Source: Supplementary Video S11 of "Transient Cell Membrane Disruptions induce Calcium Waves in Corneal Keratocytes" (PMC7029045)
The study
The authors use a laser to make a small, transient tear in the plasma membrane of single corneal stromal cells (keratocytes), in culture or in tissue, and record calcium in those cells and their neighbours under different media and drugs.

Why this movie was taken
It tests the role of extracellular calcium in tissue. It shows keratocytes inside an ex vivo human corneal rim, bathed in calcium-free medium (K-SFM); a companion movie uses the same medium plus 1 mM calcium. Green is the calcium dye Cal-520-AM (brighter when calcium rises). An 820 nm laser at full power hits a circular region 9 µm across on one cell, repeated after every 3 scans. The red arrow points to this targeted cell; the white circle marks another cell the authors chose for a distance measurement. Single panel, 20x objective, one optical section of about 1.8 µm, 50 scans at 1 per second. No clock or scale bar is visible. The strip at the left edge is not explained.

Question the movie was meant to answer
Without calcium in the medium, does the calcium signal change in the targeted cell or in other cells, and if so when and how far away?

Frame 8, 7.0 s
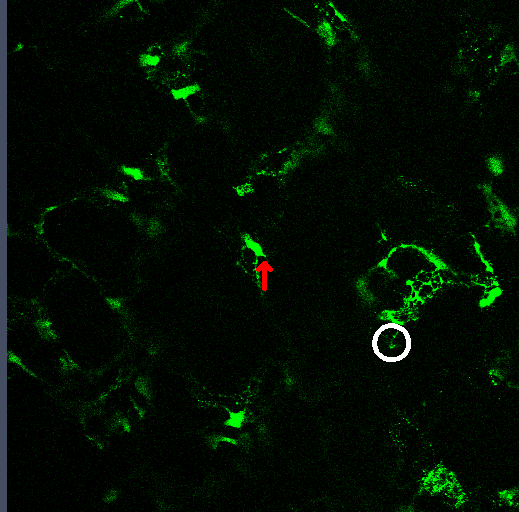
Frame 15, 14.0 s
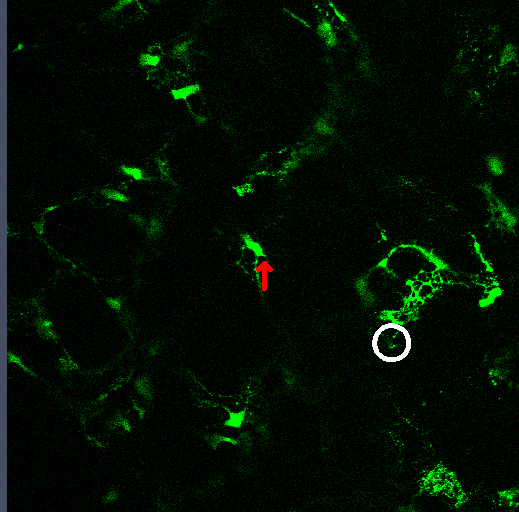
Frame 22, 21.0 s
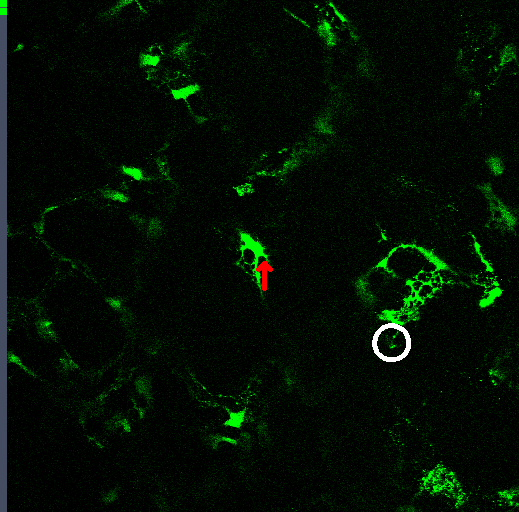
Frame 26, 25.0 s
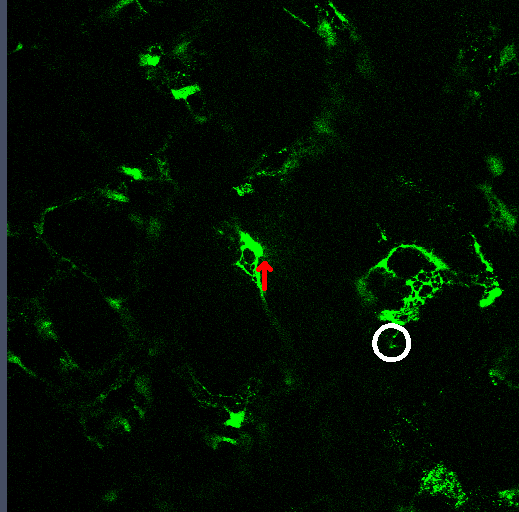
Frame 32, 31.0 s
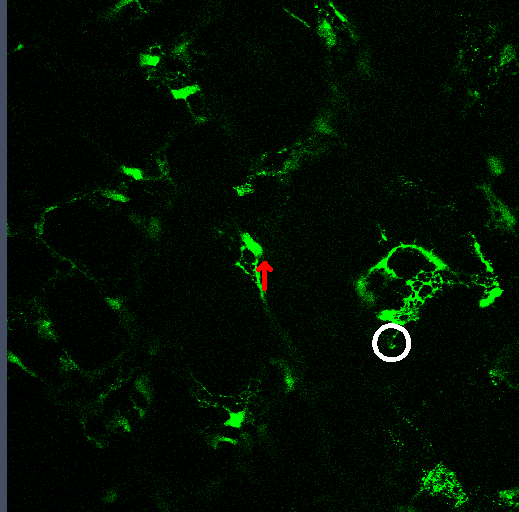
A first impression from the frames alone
A neighbour raises calcium before the wounded cell does, and its wave runs toward the wound. The frames show the far-side meshwork stepping up from about 7 s, while the target first steps up at 16 s. The lobes follow and the target-facing flank rises last, from about 25 s to a plateau near 40 s. A messenger leaving the wound should normally reach the facing side first (established knowledge). Inference: a wave was already travelling in the unstimulated stroma, or sub-threshold pulses released a messenger to which only the far side was sensitive. Either would mean that a distance measured from target to responder in this field need not be a propagation distance. Overlapping cells or a slow focus tilt remain possible.

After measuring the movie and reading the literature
A neighbour's calcium rises before the wounded cell's
In one of the human cornea movies, calcium rose at the far side of an unwounded neighbour and spread slowly through it toward the wound, starting before the laser-wounded cell itself responded; the cause is untested.

No movie here has a recording before the laser, a sham pulse or a second dye, so the cause of what follows is untested.

When a cell is torn, calcium should rise there first and then in its neighbours. In 2 of 6 corneal rim movies a distant cell rises first. In S11 the meshwork of a vacuolated neighbour, about 130 um from the target by the Fig. 4 bar, jumps at frame 8 and climbs by a third; the target is flat until frame 16. Of 106 blocks far from the target, only the 3 in the meshwork rise significantly in this period. The rise then appears in order: meshwork at frames 10-12, lobe at 23, inner lobe at 28, target-facing flank at 35-36, while the meshwork fades. Sideways drift is negligible and the mesh keeps its pattern.

The likeliest reading is a calcium wave entering from the right, since an upper-right cell and a connecting strand are already dimming at frame 1. That link is inferred. A tilt would also make one side fall while the other rises, as in frames 1-20; but later both fall together, which a simple tilt does not predict. The flank and circle rise after the target peaks, so two separate events, the second caused by the wound, remain a serious rival.

Two limits correct the first reader. Laser marks occur every third frame from frame 1, so the neighbour precedes the target's response, not the laser. Changes of either sign step after the marks, which suggests unrecorded time; order is safe, seconds are not.

S12, with calcium, shows an edge cell about 217 um away rising before the target, and a weak early climb in its circled cell. S13, S27 and S28 show none in 332, 426 and 287 far blocks; S14's single block is not sustained. In the 5 movies with a measurable target, the circled cell's largest step never precedes the target's. So these data do not show that the published distances are wrong; they show only that unrelated activity may share the field.

The paper's rim figures (4, 5 and 9) and legends give stills and mean distances, without onset order or pre-laser activity. Spontaneous intercellular calcium waves are known in other tissues; I found none described for keratocytes in corneal stroma. A new case of a known kind, resting on one ordered event and one weaker companion.

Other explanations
1. Two events: an independent early meshwork transient, then a wound-driven response of the flank and circle. About 22%. For: flank and circle follow the target's peak. Against: graded order mesh, lobe, inner lobe, flank.
2. Early laser pulses, not enough to raise calcium in the target, release a messenger to which the far cell is more sensitive. About 15%. For: marks from frame 1; S12's target spot creeps from 86 to 109 before its jump. Against: S11's target is flat to frame 16, no far block outside the meshwork rises, right-edge cells already fall at frame 1.
3. Axial tilt or settling. About 11%. For: right side falls while mesh rises. Against: mesh pattern and sharpness kept, later both fall together, abrupt flank steps, stable lower-right cell.
4. Noise, display scaling or duplicated frames. About 2%; against: matched null and stable controls.

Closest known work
Nearest opened: PMC7029045 itself, same movie; it reports wound-induced calcium waves and distance, not order of onset. What is left as new is the pre-target onset and the order of spread in one neighbour in S11, plus one distant early event in S12.
PMC11023258 (opened at passages): same group, corneal epithelium including ex vivo rims, wound-induced waves; no hit for spontaneous activity.
PMC9117764 (opened at passages): calcium signalling after injury in mouse corneal epithelium; no spontaneous stromal activity in the passages seen.
PMC6312409 (abstract only): periodic intercellular calcium waves in ex vivo adult cochlea, gap-junction dependent; same kind of event, other tissue.
PMC5317010 (abstract only): spikes and intercellular waves in fly epithelium.
Ten searches of open titles and abstracts found no report of spontaneous keratocyte waves in corneal tissue.

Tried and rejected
Drift, loss of focus and block-wise noise as full explanations in S11. A hidden early response in part of the target: none before frame 17. Pulse-locked excitation as cause of the 3-frame steps: falling cells step down at the same phase, so hidden time fits better. My earlier wording that published distances include cells not driven by the wound: dropped, because no circled cell has its main rise before the target's in the 5 movies that could be timed. S13, S14, S27 and S28 as repeats: rejected by the same block test.

